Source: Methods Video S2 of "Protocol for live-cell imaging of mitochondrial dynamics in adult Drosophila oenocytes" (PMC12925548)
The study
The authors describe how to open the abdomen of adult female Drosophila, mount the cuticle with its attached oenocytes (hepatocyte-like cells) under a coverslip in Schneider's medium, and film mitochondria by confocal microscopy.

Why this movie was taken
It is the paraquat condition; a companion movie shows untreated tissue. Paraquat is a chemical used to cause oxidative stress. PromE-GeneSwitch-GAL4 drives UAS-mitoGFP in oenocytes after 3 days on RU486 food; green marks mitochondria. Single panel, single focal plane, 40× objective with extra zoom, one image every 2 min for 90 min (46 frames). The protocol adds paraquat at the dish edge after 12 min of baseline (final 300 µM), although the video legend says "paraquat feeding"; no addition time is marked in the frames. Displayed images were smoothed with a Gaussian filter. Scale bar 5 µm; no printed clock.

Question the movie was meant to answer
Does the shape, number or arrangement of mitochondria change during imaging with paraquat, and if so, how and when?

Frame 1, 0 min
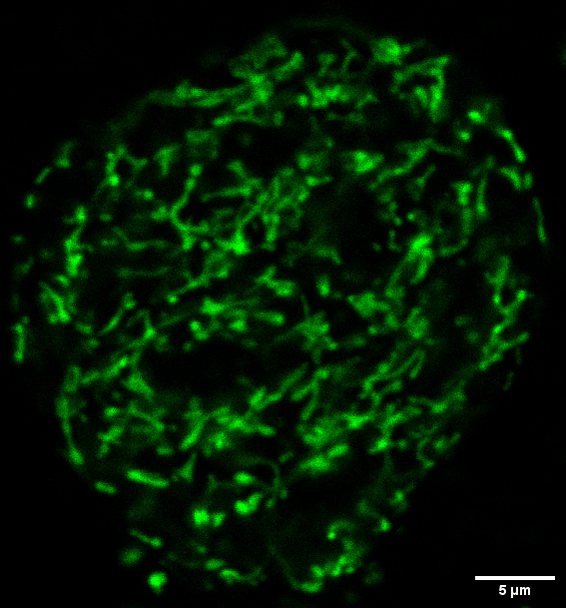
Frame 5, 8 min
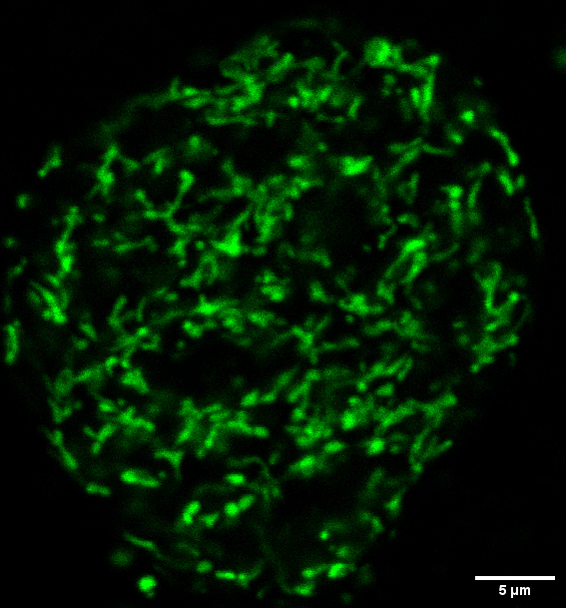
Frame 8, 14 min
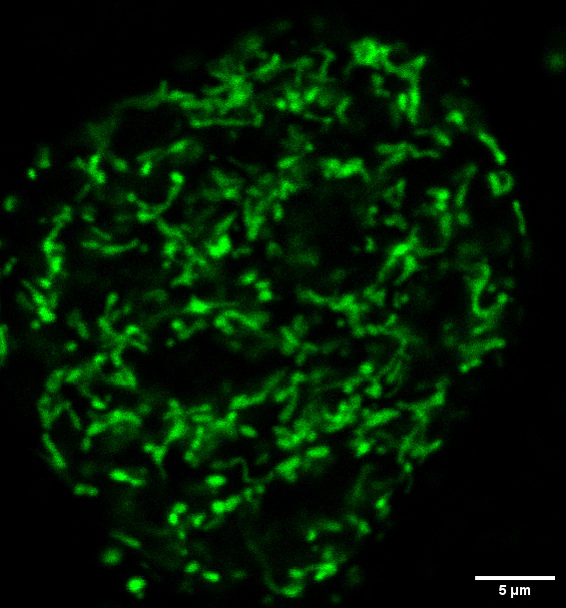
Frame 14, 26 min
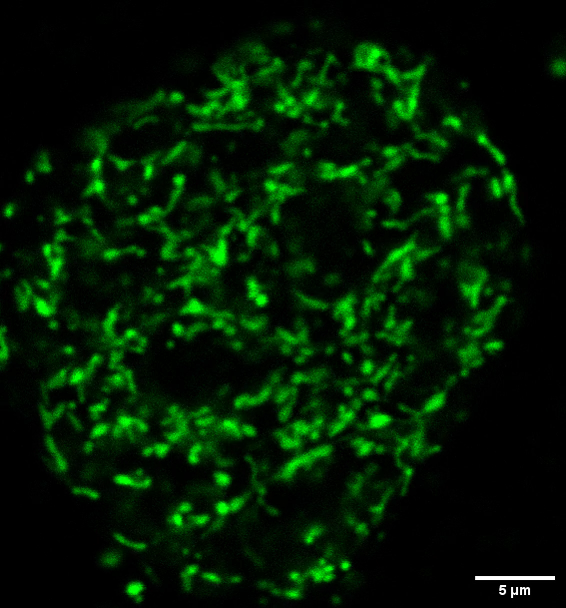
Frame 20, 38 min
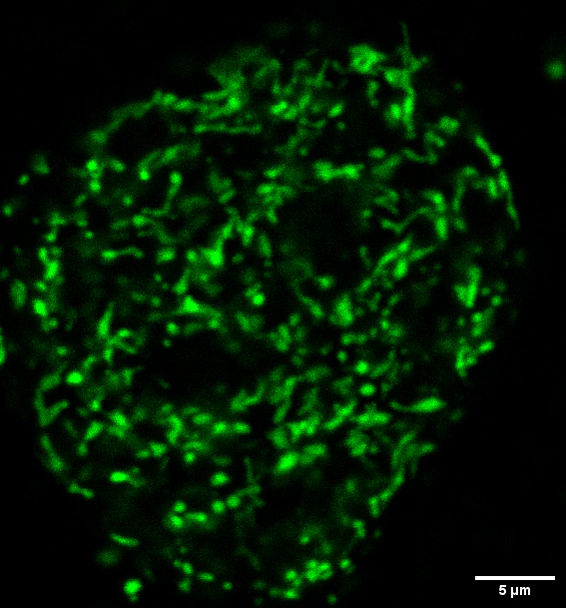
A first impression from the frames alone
Mitochondrial length falls more than fission alone would predict, so retraction or compaction probably contributes. In the notes' measurements, mean profile length falls from about 1.3 to 0.7 µm while profiles rise only from about 250 to 325. Multiplying these, summed length falls from roughly 325 to 228 µm, about 30%. Pure division at constant total length would need about 460 profiles. Total mitoGFP signal ends within a few per cent of its start, so matrix is not obviously lost. The frames show a matching route: the triangular body above the main mitochondria-free region loses its long tails and becomes a compact bright oval, and a marginal strand gives way to a bright round body, without an obvious train of daughters. My inference is that two processes are mixed here, Drp1-type scission and shape change (shortening with thickening or swelling), which a 'fragmentation' score would merge. In other cells, rounding under oxidative or ionic stress can occur without division.

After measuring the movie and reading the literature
Mitochondria break up; a few may ball up
In one fly liver-like cell filmed in the paraquat condition, mitochondria become shorter and more numerous by more than simple cutting in a flat plane explains, but tilting of pieces out of the plane fits as well as true shortening, and only one followed mitochondrion clearly drew in a side arm and balled up.

What cannot be settled comes first. The claim needs 3D volumes and a Drp1 test, and the paper has one treated cell in one plane. Two checks that I could run went against a strong version of it. Of 16 long isolated mitochondria picked by rule and followed for 40 minutes, none cleanly drew in a limb and balled up; three shortened or thickened and brightened, two of which also shed a piece and one of which later re-elongated. And digitally cutting frame 1 and tilting the pieces out of the plane, with no shortening at all, fits the cell-wide numbers.

The raw observation is real. Profiles rise from 249 to 313 while skeleton length falls by a third, and total signal ends within a few per cent of its start. The reader's arithmetic does not follow from it. Skeletons drop the ends of every object, and frame 1 is unusually sharp; corrected, the loss is 14-19%. Nor would division need to show 460 profiles: a true 1.8-fold rise is counted as about 1.2-fold because neighbours merge. The authors' own count rises about 1.75-fold (Fig. 5C).

Something beyond flat cutting remains. Pure cutting leaves corrected length at 0.92-0.95 of the start, against 0.83 observed, and raises round bodies from 68 only to 76 at a matched count, against 69 to 149 in the movie. Adding 20% contraction fits length; adding tilt fits length equally and round bodies better, though its all-in-plane start makes it an upper bound and it produces too many saturated objects. Tubules that stay tubular widen only 3-7%, so there is no general swelling.

Among the reader's two examples, one holds. A branched strand at the left margin keeps a lower limb to frame 18, loses it by frame 19, and becomes a bright ball. Core signal rises from 22k to 35k while limb and arm lose signal; the local sum is 69k and 70k at those frames but fluctuates by about a tenth between. Its upper arm seems to separate, so division probably occurs too. The triangular body compacts, but nearby signal falls, so its tails may have left the plane.

The untreated movie shows none of this, but it is far blurrier.

Fission-independent shortening into a bulb is known in uncoupled mammalian cells, including without Drp1 and possibly alongside fission (PMC5762872). The source paper scores number only. What may be new is the fly oenocyte and paraquat setting, resting on one clear organelle. Cause and mechanism are untested.

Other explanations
1. Division plus reorientation out of plane, ~40%. For: 200 cuts with isotropic tilt gives n 1.23, skeleton 0.71, corrected length 0.80, close to the movie; the triangular body loses local signal. Against: my model starts with every tubule lying in the plane, so it is an upper bound; it makes more saturated objects than the movie (35 vs ~11 per frame) and slightly too small an area (0.88 vs 0.95); it does not easily explain the left-margin case.
2. Division only, with measurement bias, ~15%. For: end clipping is nearly half of the raw loss and merging hides new pieces; the authors' own count rises ~1.75-fold. Against: corrected length and round bodies, though the model is imperfect.
3. Focus drift, bleaching or display, ~5% as the main cause. For: ~31 px lateral drift and an abrupt change at frame 7-8. Against: sharpness within odd or even frames and total signal are nearly steady.
4. Uniform swelling. Against: width +3-7% only, near the optical limit.

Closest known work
PMC5762872 (opened, passages; Miyazono 2018), nearest: mitochondria treated with the uncoupler CCCP shrink along the long axis into a bulb without fission or fusion, also in Drp1-knockout cells; authors say this may occur together with fission. Same: limb drawn into a brighter body. Differs: CCCP, minutes, cultured mammalian cells, 3D electron microscopy and genetic test; here one fly oenocyte, tens of minutes, one plane. Left as new: at most the tissue and paraquat setting, from one clear organelle.
PMC5320486 (opened, passages): H2O2 or 6-OHDA makes spherical mitochondria, Drp1-dependent. Differs: cell type, stressor, Drp1 tested.
PMC10998583 (abstract only): thin tails detach by fission; an alternative for lost tails.
PMC12925548 (source, opened). Ten searches gave no paraquat or oenocyte paper separating shortening from division.

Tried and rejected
Profiles x mean length as a conservation test: invalid, segmentation undercounts pieces and skeletons clip ends. My first report took rounder, brighter bodies as evidence for compaction: withdrawn, because tilt reproduces much of it. First simulation shattered the skeleton into ~1,800 pieces; second crashed; a check returned nothing and was redone as checks. Uniform thickening: not found. Early loss before the nominal 12 min addition: mostly the sharper frame 1 (frames 9-13 vs 2-6 corrected length 0.985-1.00). Triangular body as signal-conserving compaction: not shown. A global threshold merged too many objects.

